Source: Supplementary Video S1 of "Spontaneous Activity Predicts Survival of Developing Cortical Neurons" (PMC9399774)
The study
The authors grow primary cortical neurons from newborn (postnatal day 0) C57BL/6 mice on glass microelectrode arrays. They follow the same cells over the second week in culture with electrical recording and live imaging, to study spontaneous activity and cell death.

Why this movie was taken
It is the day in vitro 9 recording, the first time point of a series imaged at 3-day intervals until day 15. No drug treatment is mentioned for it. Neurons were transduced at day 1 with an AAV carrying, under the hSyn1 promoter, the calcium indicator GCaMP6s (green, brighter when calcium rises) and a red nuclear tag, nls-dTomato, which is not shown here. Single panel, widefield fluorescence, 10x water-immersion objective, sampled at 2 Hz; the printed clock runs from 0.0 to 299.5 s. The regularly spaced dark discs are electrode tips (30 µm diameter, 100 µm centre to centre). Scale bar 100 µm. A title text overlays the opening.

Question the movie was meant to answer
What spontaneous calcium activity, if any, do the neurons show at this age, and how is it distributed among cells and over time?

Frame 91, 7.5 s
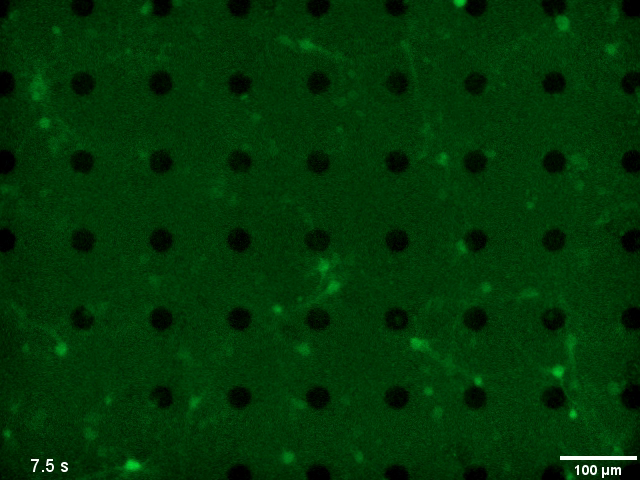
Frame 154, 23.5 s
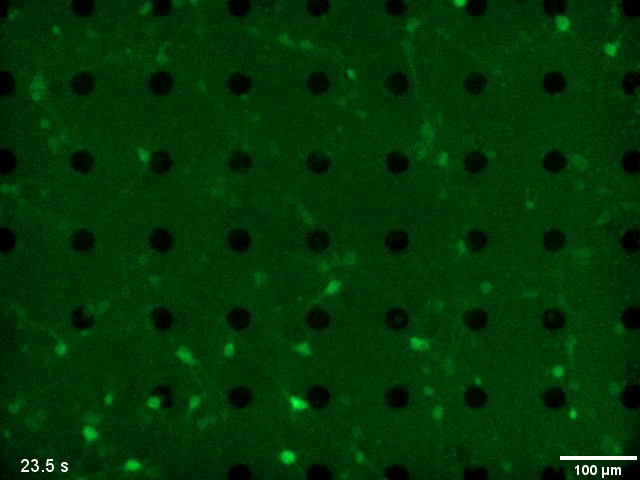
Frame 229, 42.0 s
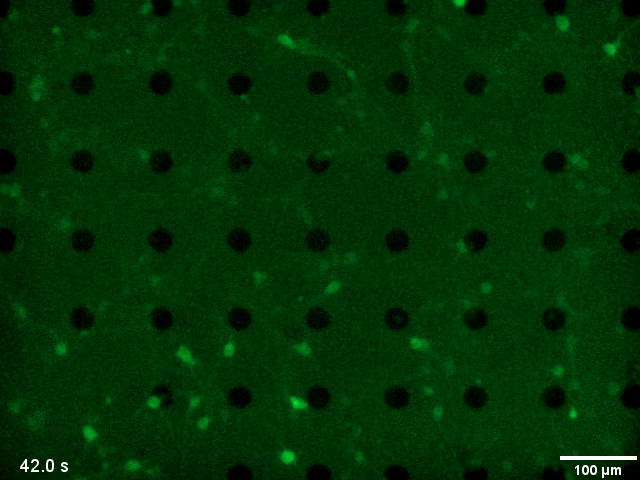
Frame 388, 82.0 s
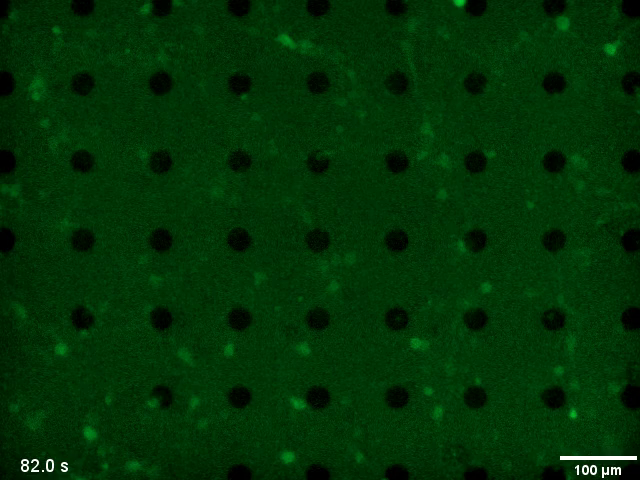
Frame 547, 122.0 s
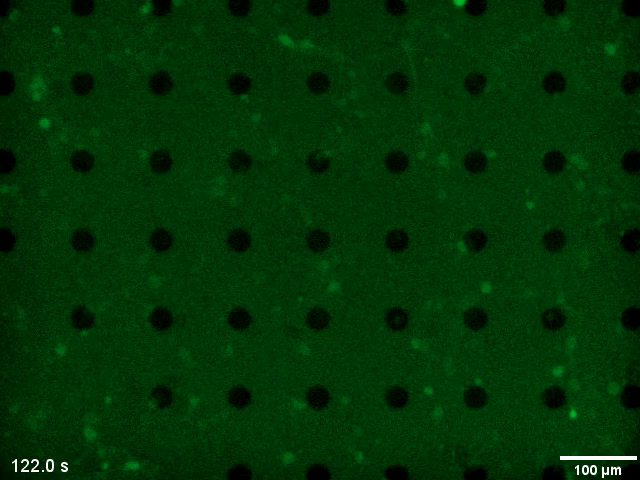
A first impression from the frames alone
A seconds-long recruitment sequence replays in nearly the same order about 235 s later. Seen: distant central, lower-right and bottom-edge cells rise first (4.5-9 s; 242-247 s). Lower-left somata then light one at a time (12-27 s; 249-261 s), and the last ones are again the soma beside a bottom-row electrode and a dim soma between electrodes. My earlier 30-site comparison gave a rank correlation of 0.91. Known: axonal conduction takes milliseconds, so delays of 5-15 s need a slow variable. Inference: slow build-up acts on cells with stable, different thresholds. Candidates are metabotropic or NMDA drive, persistent inward currents, or gap-junction-coupled plateau assemblies like those described in immature hippocampus. A preserved order on this time scale in day-9 dissociated neurons is not explained by the background. It is one repeat only.

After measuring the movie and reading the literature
Neurons switch on in the same order twice
In one nine-day-old dish of mouse cortical neurons, scattered cells switch on one after another over about 20 seconds, and about four minutes later most of them switch on again in nearly the same order.

What cannot be tested comes first. There are two slow episodes in one culture, no spikes and no drugs, so the mechanism stays inferred. The DIV12 movie of the same field does not show the effect.

At day 9 the culture twice enters a slow state of raised calcium, about 235 s apart. The first reader claimed that cells join in nearly the same order. They do: of 784 pairs of sites joining more than 2 s apart, 686 keep their order, and of bright cells 235 of 246 pairs do. Rank correlation is 0.75-0.90 under seven onset definitions, 0.85 for 45 separated sites against a shuffle maximum of 0.56, and it holds within the early and late halves (0.73, 0.82). The relay at lower left is visible by eye. Delays are less exact than order: 25 of 45 sites fall within 2 s of the common delay, above any of 5,000 shuffles (maximum 20), but 8 miss by more than 5 s. Ten of 62 episode-1 responders and 6 of 58 episode-2 responders are not shared. Looping, drift and lamp change do not explain it.

Position does not predict timing, which argues against a diffusing wave. Early cells step up together, weaker joint steps precede episode 2, and later cells rise singly. The simplest account is a superburst-like episode followed by latency-ordered recruitment. It is inferred, and bursts within the plateau are barely resolved. Gap-junction and intrinsic-plateau accounts are less likely but not excluded.

The replication is partial. DIV15 keeps order (635 of 738 pairs), but only its late half is ordered (rho 0.65 versus 0.03) and fixed delays do not beat shuffling clearly (30 of 55; shuffle maximum 30). DIV12 shows no consistent order. The DIV9 order was not detected at later ages, with only 13-22 shared sites.

The source paper does not report it. All seven figures, the supplement text and relevant passages were examined; its synchrony window is 0.5 s. Nearest is Wagenaar 2006: superbursts at this age, without single-cell order in the passages read. Conserved recruitment order is known in cultures on much faster scales. What remains new is single-cell order across about 20 s, replayed once in one DIV9 culture. I rate it a real new case of a known kind. Longer recordings from more cultures, with spikes and with NMDA, mGluR and gap-junction block, would decide it.

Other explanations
1. Intrinsic slow calcium or persistent-current plateaus, or gap-junction-coupled assemblies. For: half-height durations of 9-62 s; the paper cites TTX-resistant transients. Against: joint starting steps across the field; no dependence of timing on distance, although close pairs (<60 px) had smaller median gaps than far ones (3.1 versus 5.9 s; 5.4 versus 6.2 s), so local coupling is not excluded. About 20%.
2. Fixed synaptic chain. For: preserved delays. Against: seconds per link need slow integrators, merging it with the best explanation. About 8%.
3. Diffusing transmitter, potassium or astrocyte wave. Against: plane R2 below 0.1. About 5%.
4. Common trigger (light onset, stage, medium). For: DIV9 and DIV15 first episodes begin within about 8 s of recording start, and both pairs are about 235 s apart. Against: episode 2 has no known trigger, DIV12 starts at about 38 s. It would not explain cell order by itself. About 5%.
5. Artefact (loop, drift, stray light, threshold). Tested and rejected. About 2%.

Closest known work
Nearest, PMC1420316 (passages opened; Wagenaar 2006): superbursts in cortical cultures, including 7-11 DIV, 4-12 bursts per train with minutes between trains. Same kind of culture, age and spacing. Differs: array-wide burst counts, no single-cell recruitment order in the passages read.
PMC5802926 (passages opened): hippocampal superbursts of tens of seconds with repeated first-spike activation patterns; differs: order within short bursts (50-100 ms), mature dense cultures.
PMC2580731 (passages opened): recruitment order conserved despite time warping; differs: stimulus-evoked, responses analysed within 500 ms.
PMC4815764 (passages opened): repeating sub-population sequences within spontaneous bursts at about 21 DIV; differs: much faster, electrode-based.
Left as new: single-cell order over about 20 s, replayed once, in a DIV9 dissociated culture. Ten title/abstract searches found no such report. Crépel/Allène plateau assemblies and Wenzel's elastic seizure recruitment are recalled leads, not opened.

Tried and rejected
- Looped movie, drift; threshold choice; shared light between neighbours (30 px separation).
- Position as the cause: correlation after removing a quadratic spatial fit is 0.76-0.91.
- Brightness as the cause: onset-amplitude rho -0.26 to +0.04 with fractional thresholds, so unlikely; up to -0.48 with low absolute ones, so those onsets are partly brightness-biased.
- My earlier statement that per-cell latencies reproduce to about 1 s: narrowed. It was an IQR for bright sites; only 17 of 27 bright and 19 of 45 of all sites lie within 1 s.
- DIV15 as a full replication: rejected for delays and for its early half.
- Order kept across days: not found.
- A separate assembly in the brief events at 85, 184, 196 s: overlap 13 sites, 17 expected, P=0.11, not shown.
- DIV12 rho of 0.7 in wide windows comes from early versus late groups; late-only -0.40 to -0.07.

